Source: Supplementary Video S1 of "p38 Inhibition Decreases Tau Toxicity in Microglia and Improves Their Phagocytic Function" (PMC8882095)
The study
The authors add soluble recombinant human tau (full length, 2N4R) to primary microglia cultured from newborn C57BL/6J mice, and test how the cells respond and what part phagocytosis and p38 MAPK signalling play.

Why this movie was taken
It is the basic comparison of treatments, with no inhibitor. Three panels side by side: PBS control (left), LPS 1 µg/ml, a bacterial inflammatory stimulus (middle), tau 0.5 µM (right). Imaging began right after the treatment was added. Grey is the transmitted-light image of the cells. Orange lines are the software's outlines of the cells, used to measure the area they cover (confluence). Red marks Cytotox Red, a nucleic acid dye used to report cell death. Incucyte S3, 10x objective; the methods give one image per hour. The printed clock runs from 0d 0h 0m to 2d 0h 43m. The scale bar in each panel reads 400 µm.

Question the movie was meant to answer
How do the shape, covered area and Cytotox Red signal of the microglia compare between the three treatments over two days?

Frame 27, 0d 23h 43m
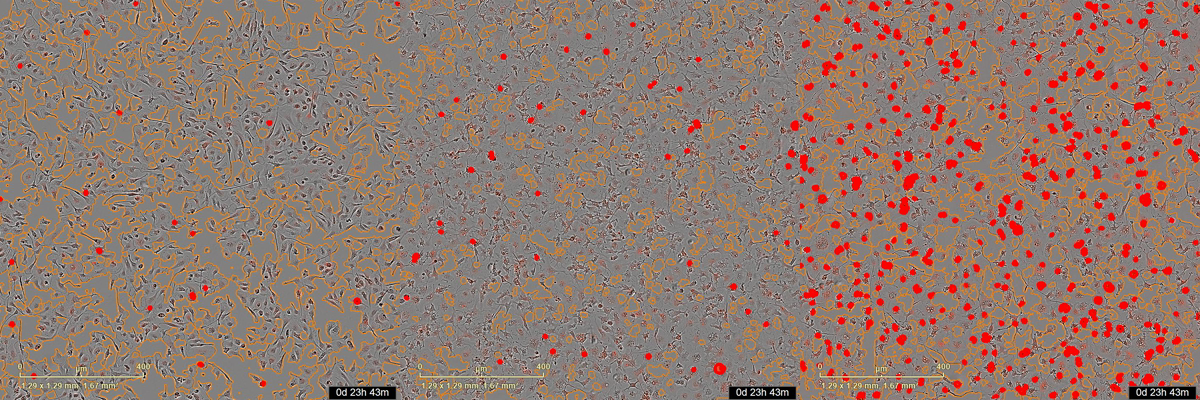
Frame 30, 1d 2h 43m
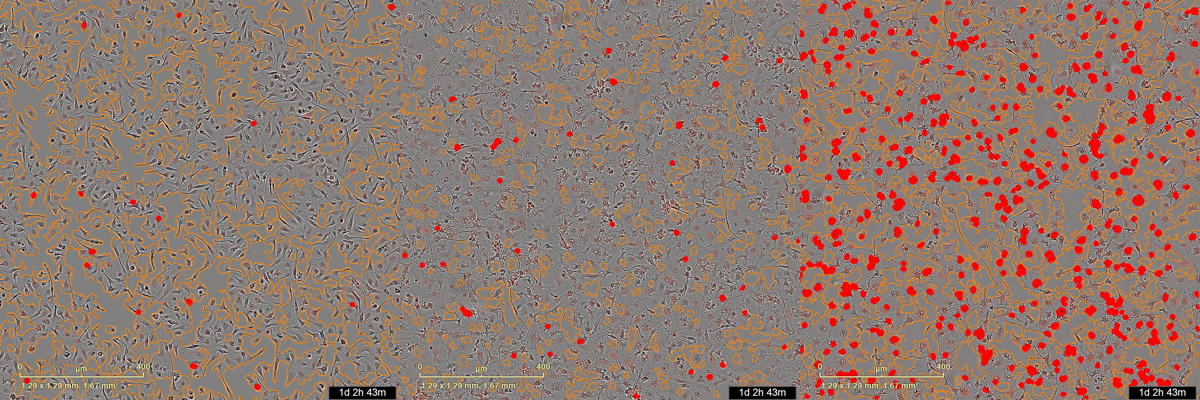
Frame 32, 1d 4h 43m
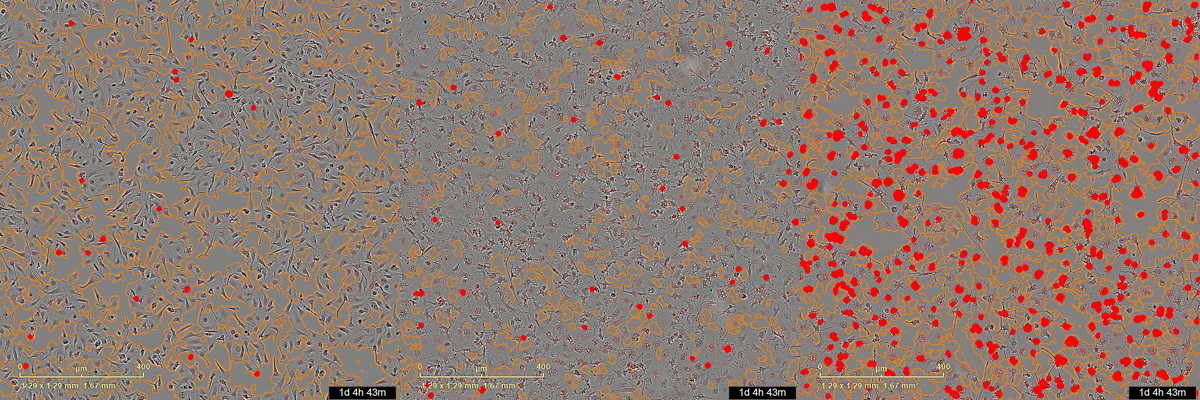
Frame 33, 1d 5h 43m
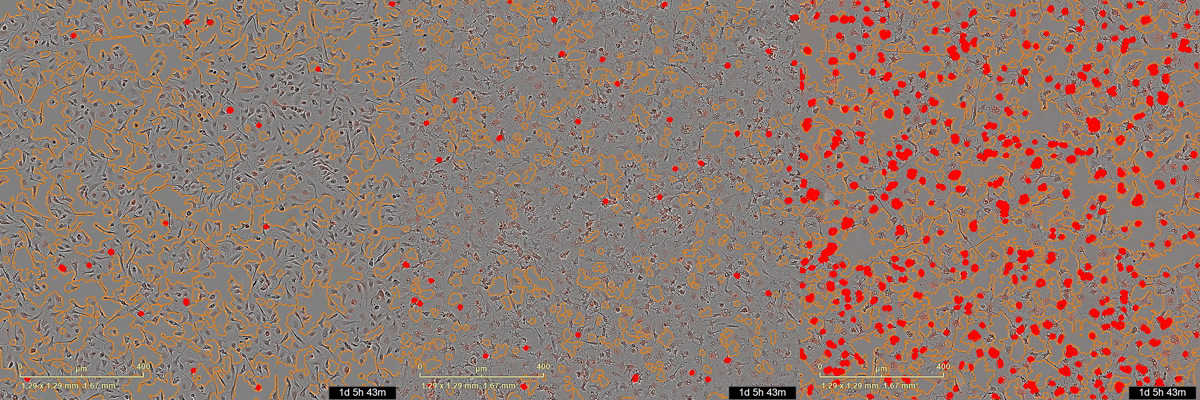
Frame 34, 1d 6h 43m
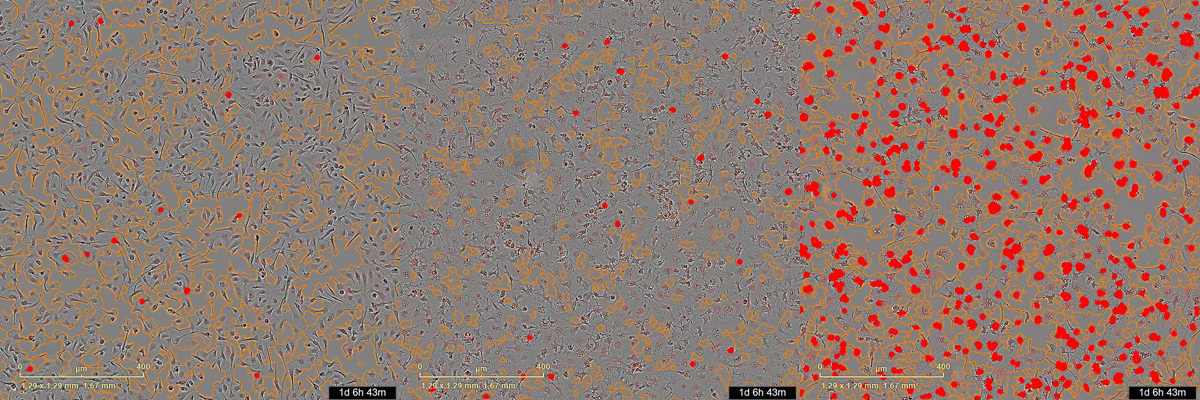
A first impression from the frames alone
Tau-treated survivors lose cover for a second day without a matching rise in membrane failure. Seen: bare ground grows from about 10% at 23 h 43 min to about 32% at two days while the number of compact Cytotox Red spots hardly changes. Survivors keep extending and withdrawing processes but lose slightly more than they regain. Inference: the late loss of cover is a separate phase from the death phase. It could come from shrinkage of living cells, reduced adhesion after the sheet is broken, detachment of remnants of dead cells, or death in which the corpse floats away and is never counted. A confluence curve alone would merge these phases.

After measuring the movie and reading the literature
Tau-treated microglia lose cover after dye counts plateau
In one tau-treated field bare ground grows about four-fold during the second day while the number of dye-marked objects stays near 300; the paper's own graphs already show this, and fewer unmarked cell bodies, perhaps with some shrinkage, probably explain much of it, though what happens to each cell could not be followed.

What cannot be settled comes first. Deciding between cell loss and cell shrinkage needs tracked living cells, nuclear counts of attached cells and counts of floating ones. None is available: hourly frames with stage jitter defeated tracking (6 of 2895 links lasted 20 frames). Cause and mechanism are therefore untested.

What is seen is clear. In the one tau field, bare ground grows from 8% at 23 h 43 min to 32% at two days, while red objects stay near 300. Neither control well does this: bare ground falls in PBS and stays at 1-2% in LPS. Red is not perfectly flat, since blobs enlarge.

The reader's interpretation holds only in part. "A separate phase" is weak: this field opens faster after 24 h, but the paper's mean confluence, n = 4, falls almost steadily from about 9 to 48 h. "Survivors" is also uncertain, as many objects at the tract edges are red.

The reader's refuting test was constant area per living cell with falling cell number. My proxy leans towards that. Texture-detected unmarked bodies fall 34-49% at 5 of 5 thresholds, in 16 of 16 tiles and in 5 of 6 crops, while red stays level. Total bodies fall 22%, cover 24%, cover per body 3%. Against this, LPS bodies also drift by 11%, texture peaks include processes, and a faint-red detector gives only 9% fewer total bodies and 17% less cover per body. That detector fails its own controls, falling by about half where cells persist, but shrinkage remains possible. I infer that newly red objects replace red ones that leave or are engulfed.

Whether red means death is a further question. Supplementary Fig. S1 shows dye over vacuolated cell bodies and a mask larger than the signal. Red tint is raised at time zero in 5 of 5 tau panels and 0 of 6 others, and about 2 of a dozen red objects followed by eye seem to change shape. Independent DAPI data still support toxicity: 63 against 34%.

Repeats are thin. Both other movies opened end at 24 h; S4 shows the start of the split, S3 does not.

The source paper plots both curves and states the plateau. The passages read do not discuss why cover keeps falling. The nearest known result is thus the source paper itself; what remains is a caution that a count of attached red cells is a balance rather than a cumulative toll.

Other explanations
(1) Shrinkage of living survivors as sole cause: for, -17% cover per body by the weak detector; against, -3% by the texture detector and loss of bodies in 16 of 16 tiles. 0.15. 
(2) Retraction of cells already red: for, late red objects often sit in small isolated footprints; against, area by nearest body does not fall for red (2452 to 2578 um2), but that measure mixes in neighbours and is weak. 0.4 as contributor. 
(3) Some red objects are not dead: for, by eye about 2 of roughly a dozen red objects that I could follow in frames 49-52 seem to change between process-bearing and round; Fig. 1C and Supplementary Fig. S1 show red over vacuolated cell bodies rather than compact nuclei, and a mask larger than the signal; red tint at time zero is raised in 5 of 5 tau panels (median R-B 25-36) against 0 of 6 panels without tau (13-15). Against: identities are unsure, dying cells also retract, the tint may be background only, and DAPI gives 63 against 34% dead at 6 h. 0.25. 
(4) Focus, mask or display artefact: against, 2 of 2 controls do not show it, tracts are visible by eye. 0.03. 
(5) Distinct second phase: for, bare slope doubles near 24 h in this field; against, mean confluence of 4 falls almost steadily from about 9 to 48 h. 0.2. 
(6) Detached corpses never counted: not testable; compatible with the best reading.

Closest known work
PMC8882095 (the source; opened at passages and figures) is nearest: same data, both curves plotted. Left as new: only the tentative body counts and the remark that the two curves part after 24 h. 
PMC10319744 (opened at passages): extracellular 2N4R tau in rat neuron-glia co-culture doubles microglial number at 48 h; opposite direction, different culture and dose. PMC5558740 (opened at passages): same group, uptake of Cy5-tau; the passages found do not report loss of microglial cover. PMC10204346 (opened at passages): tau changes microglial podosomes and filopodia; no late loss of cover in the passages found. PMC7135884 (corpse clearance review) and PMC6482146 (dye-positive living bacteria): seen in search lists only, not opened. That attached-dead counts level off when dead cells detach is general knowledge; two searches found no direct paper in microglia.

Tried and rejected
Red-object tracking: 6 of 2895 tracks reached 20 frames and steps sat near the search limit, so appearance and loss rates were dropped. Stage registration with debris: specks do not persist (excess matches 0.16 at 1 h, none at 8 h), so red motility was not separable from jitter. Nearest-body area split: too coarse. Faint-red body detector: falls by about half in both controls, so unsuitable as a cell counter, but reported because it speaks against pure cell loss. Search for dye uptake by living phagocytes: dye chemistry only.

